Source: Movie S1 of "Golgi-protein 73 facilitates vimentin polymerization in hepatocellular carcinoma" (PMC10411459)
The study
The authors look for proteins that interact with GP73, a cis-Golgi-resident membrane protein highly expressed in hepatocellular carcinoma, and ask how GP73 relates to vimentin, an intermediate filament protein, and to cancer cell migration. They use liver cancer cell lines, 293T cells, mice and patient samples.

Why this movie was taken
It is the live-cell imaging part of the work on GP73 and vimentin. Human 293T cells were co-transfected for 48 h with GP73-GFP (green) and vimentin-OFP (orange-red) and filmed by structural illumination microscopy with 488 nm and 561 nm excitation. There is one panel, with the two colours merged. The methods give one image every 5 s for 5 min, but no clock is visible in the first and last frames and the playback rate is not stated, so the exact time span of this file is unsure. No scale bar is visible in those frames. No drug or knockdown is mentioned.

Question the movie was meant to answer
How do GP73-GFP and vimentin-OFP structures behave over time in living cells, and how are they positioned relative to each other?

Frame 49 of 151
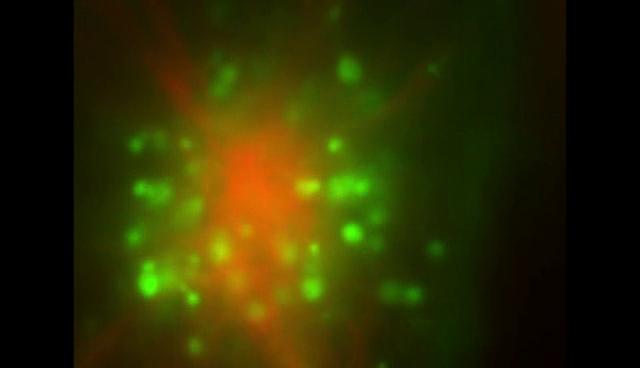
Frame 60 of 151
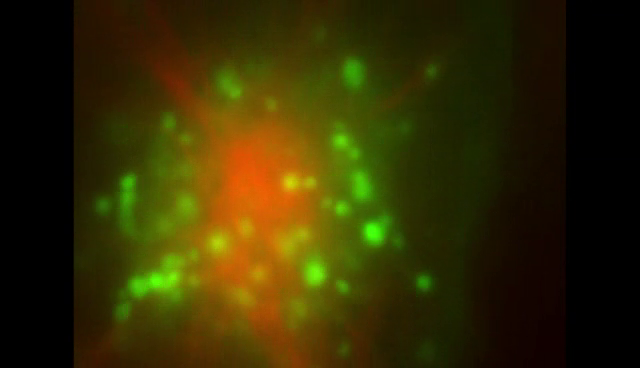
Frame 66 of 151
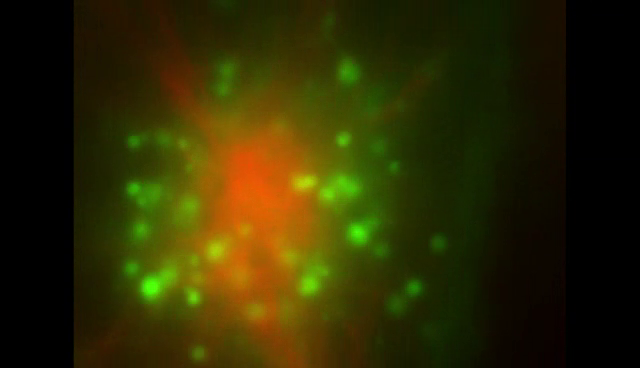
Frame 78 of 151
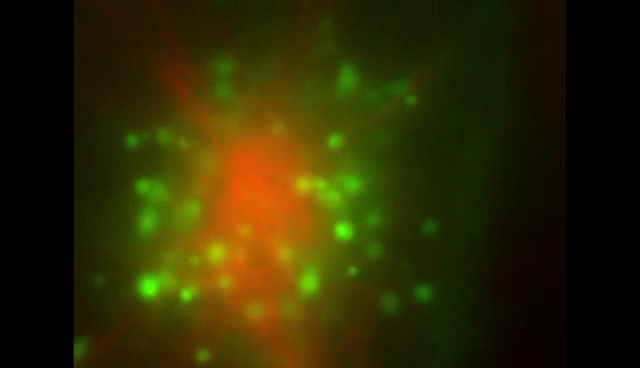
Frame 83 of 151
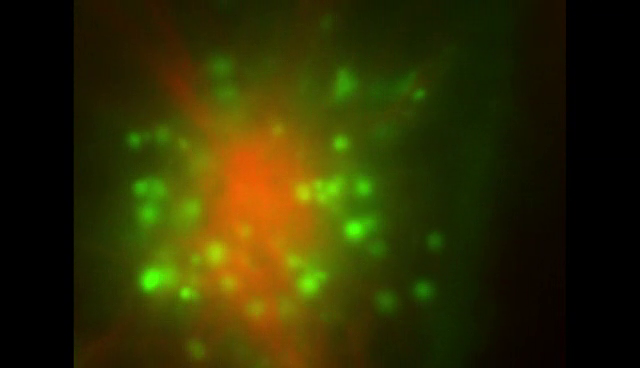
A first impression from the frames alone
Some GP73 compartments clear of the dense vimentin mass are also nearly stationary while a close neighbour shuttles. Leaving out the misplaced image, the lower dim satellite keeps almost the same place from about frame 55 to 105 while the bright punctum beside it runs inward, returns and runs inward again. A dim outlying punctum also stays at nearly the same distance from the mass, with only a slow sideways drift. Dense vimentin is therefore not needed for low mobility, which weakens the reading that slower GP73 over vimentin means vimentin binding. Anchoring to actin, ER or the membrane, sparse unresolved vimentin, or lack of an engaged motor could all hold them.

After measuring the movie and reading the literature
One still GP73 spot in sparse vimentin
In one cell, one of the two dim GP73 spots said to be still outside the dense vimentin really stayed put for about a minute while its bright neighbour moved back and forth, but the other one drifted, and nothing in the movie shows what holds the still one.

The question was whether GP73 compartments outside the dense vimentin mass can also be still. The test of cause, vimentin-null cells with ER, actin and microtubule markers, cannot be run here, so only position and motion are judged.

The file holds 26 distinct images, each shown for several frames, in shuffled order that fits text-sorted file names (the cause is inferred). Frame 60 is the first image, not one stray. The rest of the window is in order: frames 54-105 are eight images, roughly 35 s at the stated 5 s interval.

One of the two named puncta holds up. The lower satellite stays within 2-3 px (rg 2.9, net 2.3) while its bright neighbour goes inward, back, inward and partly back again (rg 8.3). It can be followed for 12 images with a nearly flat mean squared displacement. It wobbles more than a fixed spot (under 1 px), and its sideways steps correlate with those of two neighbours, so it may share some local motion. The second named punctum fails: it keeps its distance from the mass but travels sideways with steps up to 15 px. A third, at (415,290), stays in one area for all 26 images but is too loose to count as still.

Across the cell, stillness outside the mass is the minority: 2-3 of 8-11 tracks in low red are tight, against 13-15 of 23-29 in higher red. That could look like support for vimentin holding GP73, but it is weak. Red intensity and distance from the centre are almost one variable (rho about -0.87), the partial correlation is only -0.24 to -0.30, and at the strictest linking limit 16 of 60 shuffled orders do as well. The movie therefore neither proves nor removes a vimentin effect.

The satellite sits at red 49, against 221 in the core and 12 outside the cell, and shows no red peak. So dense vimentin was not needed for that one punctum. Thin or out-of-focus vimentin is still possible, because the image is blurred and filaments are not resolved.

In the passages and figures I read, the source paper says vesicles crawl along filaments and shows stills in Fig. 4J, without measuring mobility; Fig. S4 and the movie legend add nothing. Still and motile endolysosomes side by side, with ER tethering as one cause, are known (PMC8316374), and vimentin restraining vesicles has been reported (PMC7650580). What remains is a single new example of ordinary mixed motility. The image order is the more useful warning for readers of this movie.

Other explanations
1. Sparse, unresolved or out-of-focus vimentin holds the satellite (about 20%, not excluded). For: red there is above the outside-cell level and the image is blurred. Against: no red peak on it. The small raw red peaks on the outlying and (415,290) puncta (+3.4 and +2.6) are within what their green signal predicts (residual +1.1 +/- 1.6 and -0.4 +/- 1.1), so they are not evidence of vimentin.
2. Different puncta passing through one place (about 7% for the satellite). Against: continuous position and brightness (99-118) over 12 images. A swap between 5 s samples cannot be strictly excluded.
3. Stage or focus drift as the whole account (under 5%). Against: one still and one moving neighbour, and small red shifts. Against my reading: the satellite's sideways steps correlate with those of the bright and outlying puncta (r 0.8, 0.8; not with (415,290), r -0.2; 7 steps), which suggests shared local motion.
4. Axial motion or defocus: dim puncta are broad (sigma 6.2-6.6 px against 5.1). The track is 2D, so height is untested.
5. No engaged motor, or ER, actin or membrane tethering: all fit, none tested.

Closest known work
PMC8316374 (opened), nearest: endolysosomes in U-2 OS cells are confined, free or directed; ER-tethered SNX19-positive puncta are less motile than neighbours in the same field, and mostly static in the peripheral cytoplasm. Same: still and motile compartments side by side. Different: endolysosomes, with an identified tether. Left as new: only that one GP73-GFP compartment in one 293T cell does this outside the dense vimentin.
PMC7650580 (opened): vimentin constrains caveolin-1 vesicles and its depletion raises motility. Same subject; different cargo, with a knockout.
PMC6353089 (abstract only): vimentin inhibition relocates lysosomes and autophagosomes.
PMC3226628 (abstract only): GOLPH2/GP73 traffics through endosomes.
The GP73-vimentin search returned only the source paper as a direct match.

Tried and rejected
151 time points: rejected, 26 distinct images. Frame 60 as a single stray image: rejected, it is the start of a shuffled series. Drift as the cause: rejected. Outlying punctum as stationary: rejected. (415,290) as a better second case: downgraded, it fails the tight criterion. Brightness as predictor of mobility: no relation in the window (rho -0.03 to -0.10). Red peaks as vimentin on the outlying and (415,290) puncta: rejected, explained by green signal. Mobility-red trend as evidence for vimentin: weak after the distance and shuffle tests.

